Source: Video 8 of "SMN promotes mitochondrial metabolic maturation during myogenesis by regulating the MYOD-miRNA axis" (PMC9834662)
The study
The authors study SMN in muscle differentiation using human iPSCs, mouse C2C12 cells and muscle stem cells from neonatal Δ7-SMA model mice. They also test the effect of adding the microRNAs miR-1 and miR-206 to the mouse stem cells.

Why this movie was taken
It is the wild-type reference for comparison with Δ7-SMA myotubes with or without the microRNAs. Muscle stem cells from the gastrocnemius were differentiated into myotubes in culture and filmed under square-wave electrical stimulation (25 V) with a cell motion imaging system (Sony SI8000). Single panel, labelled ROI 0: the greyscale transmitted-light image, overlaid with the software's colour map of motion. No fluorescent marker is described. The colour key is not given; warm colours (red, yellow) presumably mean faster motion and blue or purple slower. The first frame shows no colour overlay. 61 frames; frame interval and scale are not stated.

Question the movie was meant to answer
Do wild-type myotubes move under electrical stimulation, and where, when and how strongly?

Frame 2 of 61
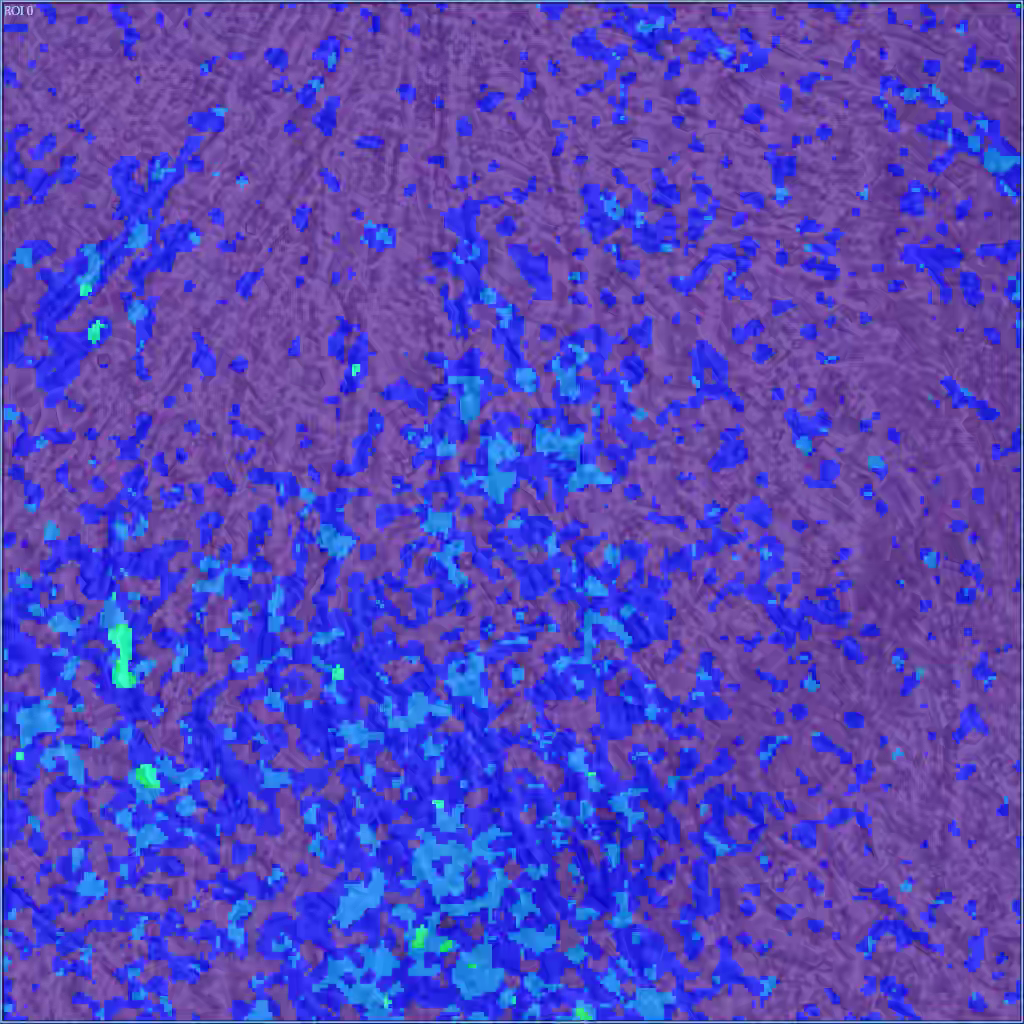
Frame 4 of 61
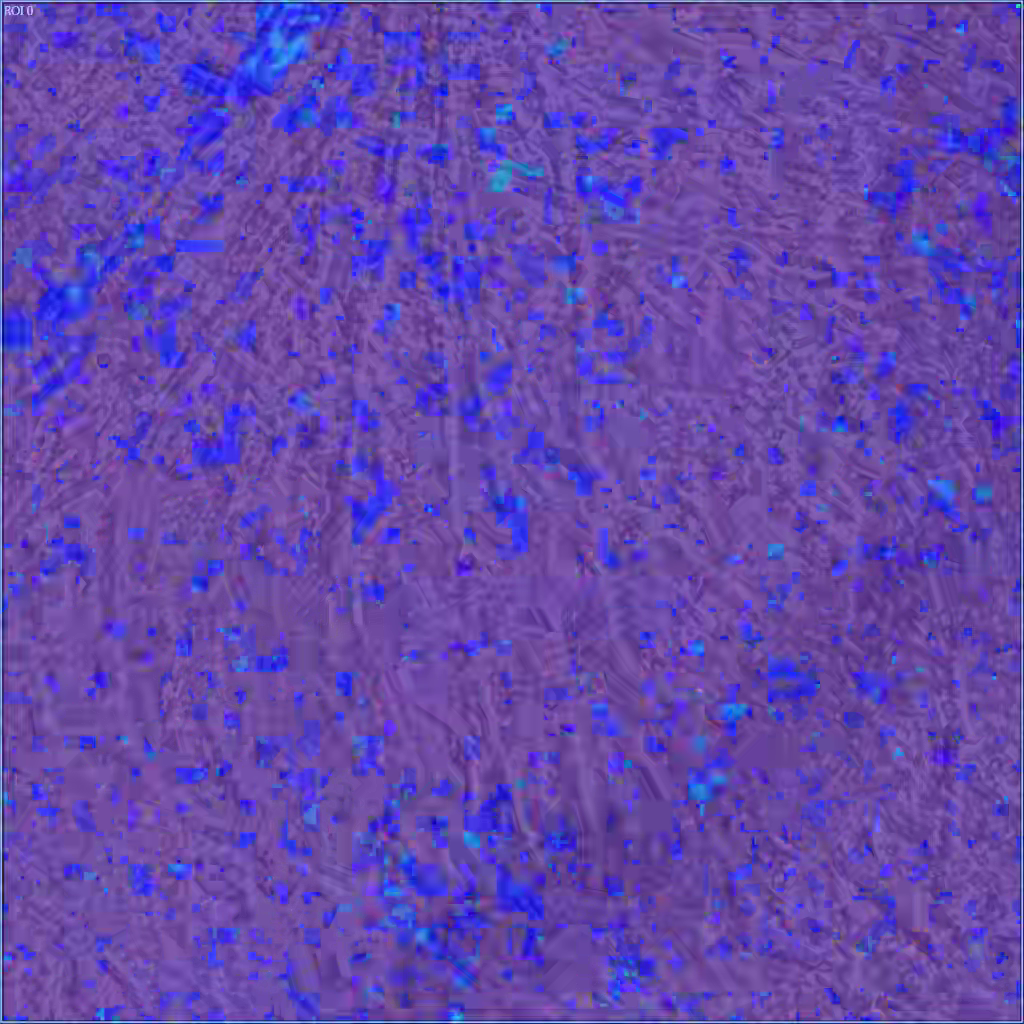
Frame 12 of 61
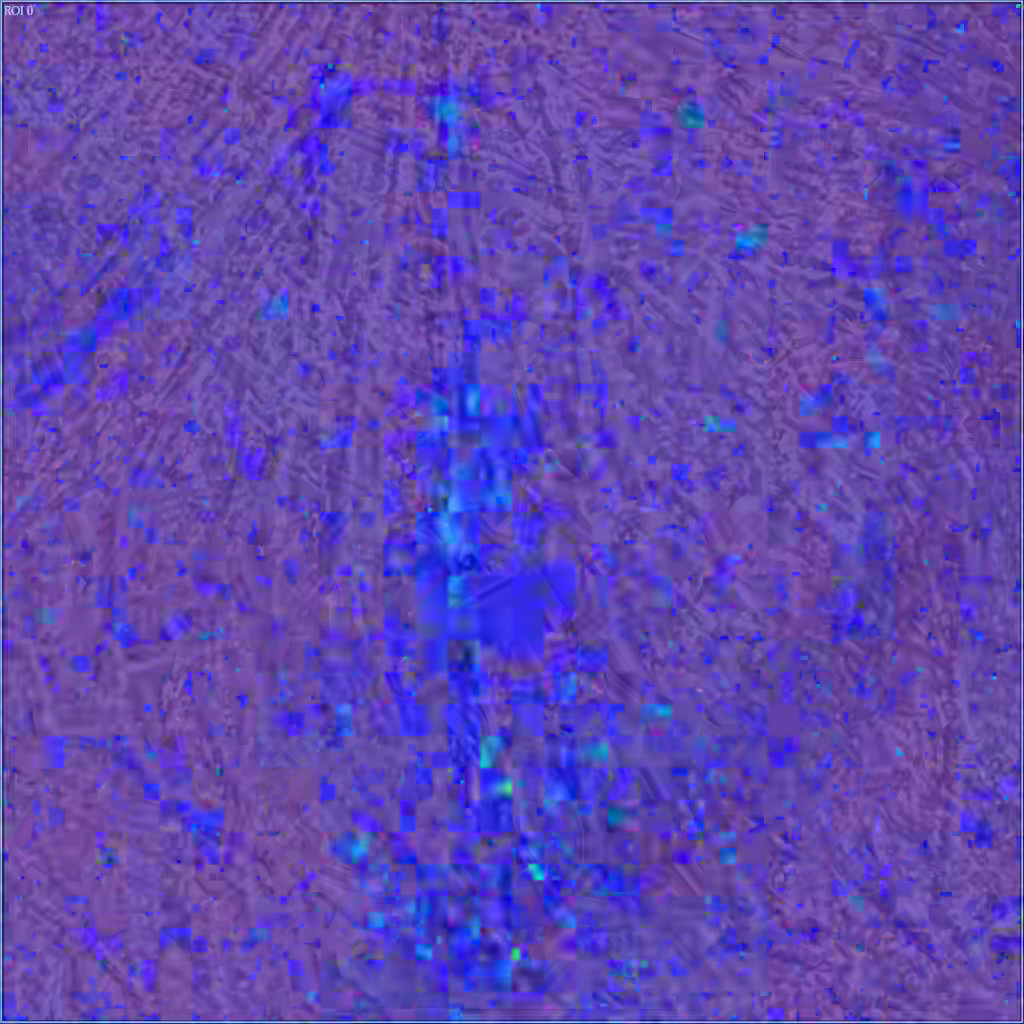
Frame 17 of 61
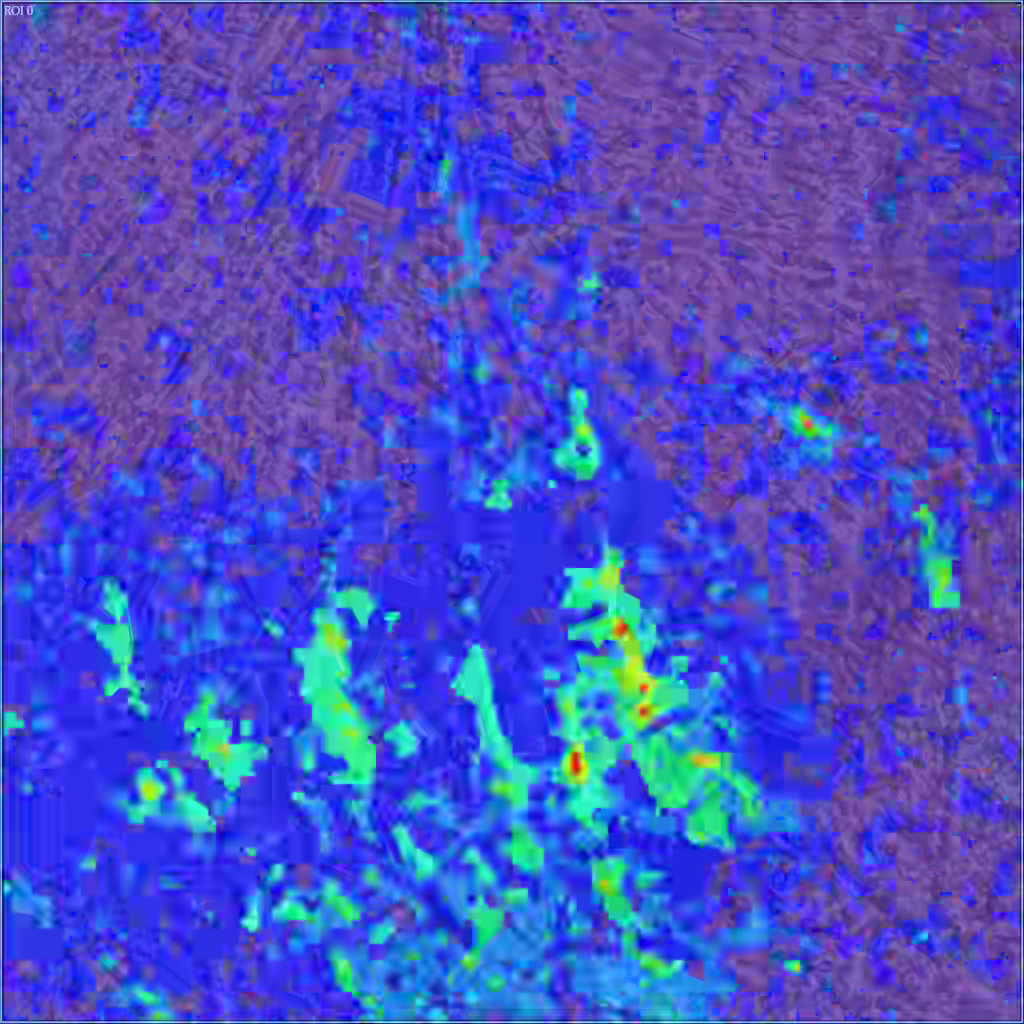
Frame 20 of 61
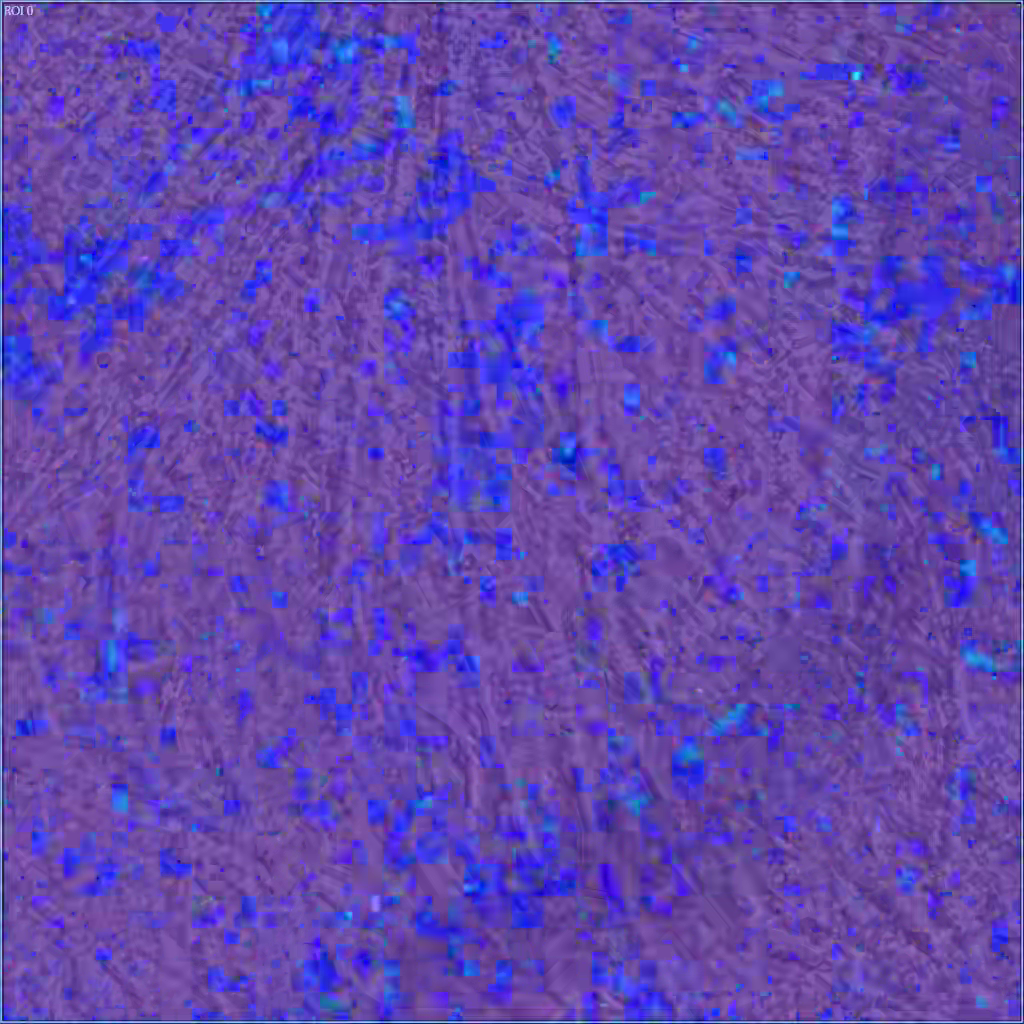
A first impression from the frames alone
The fanned-out tract may be phase-locked but late, rather than spontaneous. Frames: this tract is fast or moderate at 8, 24, 30 and 42, and carries slow axis-aligned motion at 2, 13, 19, 35 and 52. From 8 to 35 the steps are 5, 6, 5, 6 and 5 frames. The tract is slow or quiet during the main central bursts (17, 23, 32, 40, 50, 61) and typically moves one to three frames after a burst (19 after 17, 24 after 23, 30 after 28, 35 after 32, 42 after 40, 52 after 50). My notes called the solo bursts spontaneous, but counting the weak events too shows a recurring lag. Inference: these cells could be paced with a long latency, triggered by stretch when the central tracts pull, re-lengthening after shortening that was not sampled, or excited at a different phase of the square wave (for example at its end) because they lie at another angle to the field. Established: field thresholds depend on cell orientation. Caveats: the series was chosen after looking, its motion at 4 and residual motion at 20 and 31 do not fit, and events expected near 46-47 and 57-58 are weak or absent.

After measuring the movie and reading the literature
One muscle strip moves out of step
In one stimulated sheet of cultured mouse muscle cells a slanted strip usually moves one to three frames after the main twitch, but the paper's own figure shows it can also move with the main twitch, so its delay is not fixed and its cause is untested.

The tests that would settle this finding could not be run: there are no pulse times, no high-rate speeds, no recording with stimulation off, and the direction of the tract's motion could not be resolved. What follows concerns one tract in one field.

One oblique bundle at the upper left is out of step with the centre. It moves strongly in four frames (8, 24, 30, 42) when the centre is nearly still and is quiet in seven of eight central bursts; the exception is frame 32, where part of it moves with the centre. A parallel bundle about 50 pixels away moves with the centre (correlation .75 at zero lag), so the difference is local.

A usual lag has some support. Six of seven testable central bursts are followed within one to three frames by tract motion, three strong and three weak. Three of four strong events come one or two frames after a burst (p about .03). Against it, the one-to-three-frame window stated in the finding gives p about .11 for strong events and .08 to .15 for all peaks, windows were chosen after looking, and frame 8 follows no detected burst. The weak events at 2, 19, 35 and 52 are shared by the centre and the parallel bundle, so they are not specific to this tract; I infer slow relaxation.

A fixed delay is contradicted by the paper. Fig S7G shows this field, and in its one full-burst panel (3.0 s) the tract is at top speed in the same image as the central burst. The match of field is by eye. In the raw partner movie, tract displacement correlates with the centre at .44, .37 and .29 for lags 0, 1 and 2, is shared at 32-35 and 49-51, and is solo near 43; these shifts are 0.1-0.4 pixels in compressed video and are supporting evidence only.

In V2 a strip moves with the bulk in four of four bursts and again, more slowly, some frames later in three of three testable cycles. That shows late motion can follow ordinary synchronous contraction, probably as relaxation. It does not explain frame 42, which is as fast as a contraction.

Mixed timing, seen through sparse snapshots, is my best account at about 50%; delayed excitation, stretch and extra twitches all remain open. Spontaneous contraction in some myotubes and distinct contraction and relaxation phases are known. The paper shows the tract moving but does not plot its timing. What is left as new is small: one bundle, usually later than its neighbour, cause unknown.

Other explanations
(1) Usual long latency or excitation at another phase of the square wave, about 15%. For: quiet in 7 of 8 bursts; 3 of 4 strong events at lags 1-2. Against: A is synchronous in Fig S7G 3.0 s (1 panel) and partly at f32; f17, f50 and f56 have no strong event after them; f8 follows no detected burst. Orientation to the field is unknown.
(2) Stretch triggered by the central pull, about 10%. For: centre then tract. Against: the same counts, and no dose relation: the 0.24 burst at f28 is followed by a strong event, the 0.57 burst at f32 only by a weak one. Untested directly.
(3) Spontaneous or extra twitches as the main cause of strong events, about 22%. For: irregular intervals 16, 6, 12; f8; solo displacement near V7 frame 43. Against: 3 of 4 strong events fall in 1-2 frames after a burst. No unstimulated movie exists.
(4) Software or codec artefact, about 3%: the motion follows one visible bundle in four separated frames.

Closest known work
Nearest: PMC3534077 (passages opened): C2C12 myotubes paced at 1 Hz contract in time with pulses, and "a few myotubes showed spontaneous contractile activity" without stimulation. Same: paced myotubes with some autonomous activity. Different: no out-of-step tract.
PMC7511828 (passages opened): SI8000 motion vectors in cardiomyocyte sheets; contraction and relaxation start at different sites, relaxation has fast and slow phases. Different: coupled heart cells.
PMC10427763 (passages opened): velocimetry of myotubes gives acceleration and relaxation times per myotube and notes heterogeneity along the cell. Different: optical pacing, no delayed tract.
Left as new: only the description of one tract in one field that is usually later than its parallel neighbour. PMC6695424 was seen in search only.

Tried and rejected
Phase folding of V8: best 4.13 frames, nearly as good at 16.6; not better than the 5th percentile of shuffles. V8 maps are most alike at lag 33 (.22), and V2 repeats every 16-17 frames, which hints at a shared clock but gives no time scale. A broad fan mask was confounded by codec drift and by bundle B, so narrower masks were used. Direction of tract motion from V7 was not resolved. First optical-flow run gave no output. Fig S7G panels could not be matched to movie frames without a frame interval.

